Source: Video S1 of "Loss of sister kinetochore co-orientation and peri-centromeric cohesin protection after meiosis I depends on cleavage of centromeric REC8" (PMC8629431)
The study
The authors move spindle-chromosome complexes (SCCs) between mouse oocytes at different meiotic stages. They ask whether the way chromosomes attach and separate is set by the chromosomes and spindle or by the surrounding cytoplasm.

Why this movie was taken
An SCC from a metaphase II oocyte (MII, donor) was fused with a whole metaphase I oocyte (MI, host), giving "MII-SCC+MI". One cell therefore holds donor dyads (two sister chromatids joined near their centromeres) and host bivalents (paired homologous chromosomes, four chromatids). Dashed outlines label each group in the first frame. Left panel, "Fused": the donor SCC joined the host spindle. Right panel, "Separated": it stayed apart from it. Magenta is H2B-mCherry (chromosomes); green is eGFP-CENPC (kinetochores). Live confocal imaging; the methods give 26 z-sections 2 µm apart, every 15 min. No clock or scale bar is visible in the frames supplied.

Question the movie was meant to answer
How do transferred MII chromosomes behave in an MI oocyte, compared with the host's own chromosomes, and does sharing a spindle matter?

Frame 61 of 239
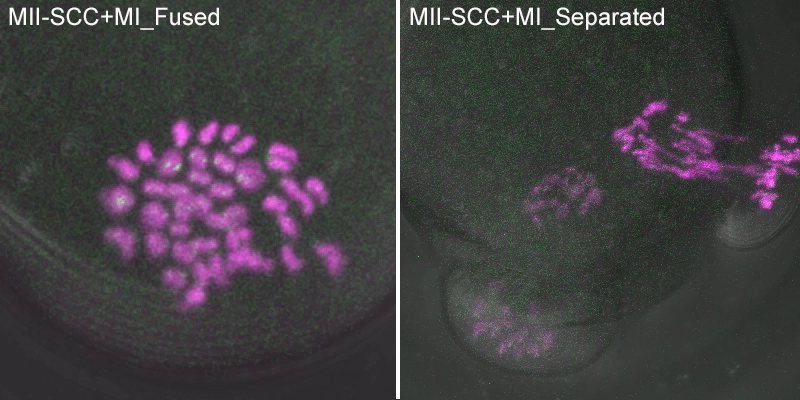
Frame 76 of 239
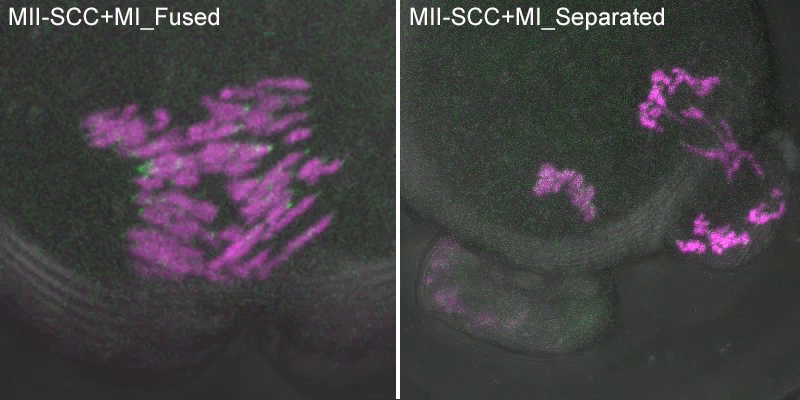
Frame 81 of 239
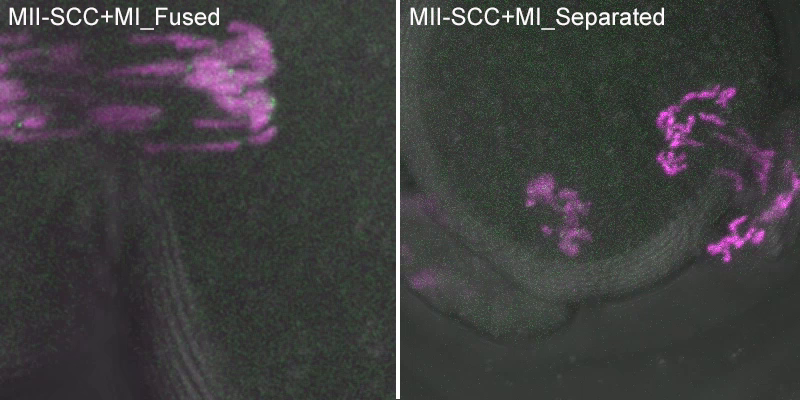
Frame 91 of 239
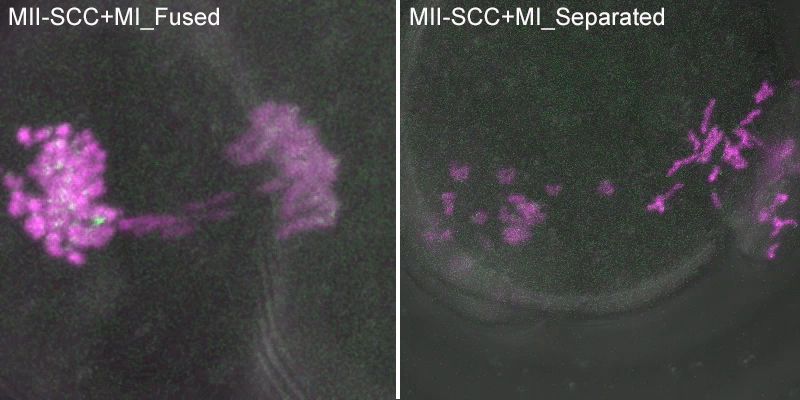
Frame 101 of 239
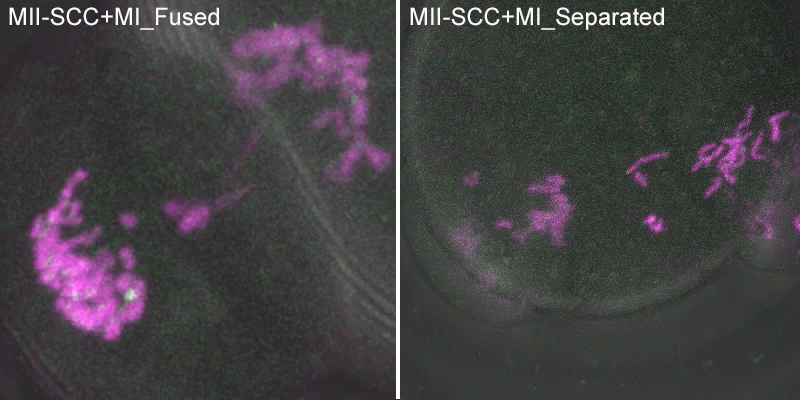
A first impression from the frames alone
In one cytoplasm, donor dyads seem to split into sisters while host bivalents yield alignable dyads. Seen: the donor set opens into two linked halves (61-76), and the retained half resolves into thin, often single rods that form no lasting plate (91-126). The host set divides over the same acquisitions, and its retained half makes a narrow row (116-126). Established: arm cohesin is cut in meiosis I while shugoshin-PP2A spares centromeric cohesin, and single chromatids cannot achieve stable biorientation. Inference: cohesin protection and kinetochore orientation stay with each chromosome set although both sets share an APC/C-separase trigger. Donor sister kinetochores were never resolved, and one oocyte is shown.

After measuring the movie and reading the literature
Transplanted chromosomes split sisters despite first-division host cytoplasm
In the one egg filmed with the two sets apart, transplanted second-division chromosomes turned into thin rods in the same 15-minute step in which the egg's own first-division chromosomes divided; the source paper already reports this in 13 of 17 such eggs and shows by staining that the rods are single chromatids.

An oocyte in its first meiotic division keeps sister chromatids together; in the second it releases them. The movie asks whether chromosomes or cytoplasm decide. In the Separated oocyte the two kinds of chromosome lie apart in one cytoplasm. This is one cell (1 of 1).

First the limits. The movie alone does not prove that the donor rods are single chromatids. Kinetochores are too dim to count. Measured by one rule on all isolated donor-side bodies, H2B content per body does not fall significantly after anaphase (median 15,351 to 12,372, p=0.63; stricter threshold p=0.18), nor does area. A first, hand-picked comparison looked better than it should have. Only width changes clearly: 10.4 to 8.0 px, or 8.2 to 6.0 px at the stricter threshold.

The description otherwise holds. There are 48 time points, each shown about five times. At 525 min neither set has separated; at 540 min both have. The donor halves stay linked by threads, and the half left in the egg becomes thin rods, while the host half gathers into a row. The reader did not mention that the rods bunch briefly and that many then merge with the host plate after frame 131.

Related movies agree, without being exact repeats. In the reciprocal transfer, dyads and bivalents divide over the same few frames in one cytoplasm. After transfer into GV oocytes, and in the Fused panel, stray rods appear after anaphase, but the two sets cannot be told apart there.

The source paper reports this as its first result. In 13 of 17 separated oocytes, dyads formed chromatids as bivalents became dyads. Figure 1B plots the timing, Figure 1D shows this cell, and Figure 1E supplies the missing test: CREST spreads with single chromatids from separated oocytes (n=8) and dyads (n=8). Figure 2 is the reciprocal test, with controls in Figure S2. Figure S1 addresses carried-over cytoplasm and old attachments. The authors infer, as the reader did, that orientation and cohesin susceptibility belong to the spindle-chromosome complex, and cite earlier grasshopper work for the same principle.

The interpretation is therefore supported, chiefly by the paper's spreads and counts. Untested in this cell are the molecules: REC8, SGO2 and PP2A are not imaged, and chromosomes and spindle travel together.

The finding is real and correctly read, but it is the published headline. What remains is the late mixing of donor rods with the host plate, in one cell, already visible in Figure 1D and expected.

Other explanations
1. Donor dyads lost sister cohesion before anaphase (ageing or handling). For: kinetochores not countable; donor bodies already spread at frame 56. Against: isolated donor bodies are wider through frame 51 than after the shared anaphase; transferred dyads are reported bi-oriented in MII-SCC+GV. About 3%. 
2. Rods are intact dyads seen edge-on or stretched. For: integrated signal and area do not fall significantly. Against: narrower bodies and CREST spreads with single chromatids. About 2%. 
3. MII cytoplasm carried with the SCC acts, not the SCC. Against: MIIcyt+MI gives dyads, and the host set in the same cell forms a row. Under 2%. 
4. Attachments made in MII persist. Against: after transfer into GV oocytes the spindle dissolves and dyads still disjoin in the five oocytes that divide. Low. 
5. Splice or focus artefact. Frames repeat fivefold and the view recentres, but the sequence is continuous and matches Fig 1D. Very low.

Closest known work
PMC8629431 (opened): the source paper; same cell, same observation, same interpretation, plus spreads and reciprocal transfer. Nothing of the main claim is left as new. It cites Nicklas 1977 and Paliulis and Nicklas 2004 in grasshopper spermatocytes as similar earlier findings (not opened, known here only through). PMC8013787 (passages opened): deprotection at meiosis II needs APC/C and not tension; related question, and the passages read describe no mixed MI/MII transfer. PMC12436617 (passages opened): restates the 2021 result on centromeric Rec8 cleavage. PMC5612927 (abstract opening only): Sgo2 and cohesin protection in meiosis I.

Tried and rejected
CENPC foci per body: signal too close to background. H2B halving per body: no significant fall under a uniform selection; the earlier hand-picked set was too favourable. Frame count as time: only 48 time points exist. Merging of rods with the host plate as a new claim: one cell, unlabelled spindle, partly in Fig 1D. Literature searches for a separate mouse report and by the wording of an older insect title found no closer paper.

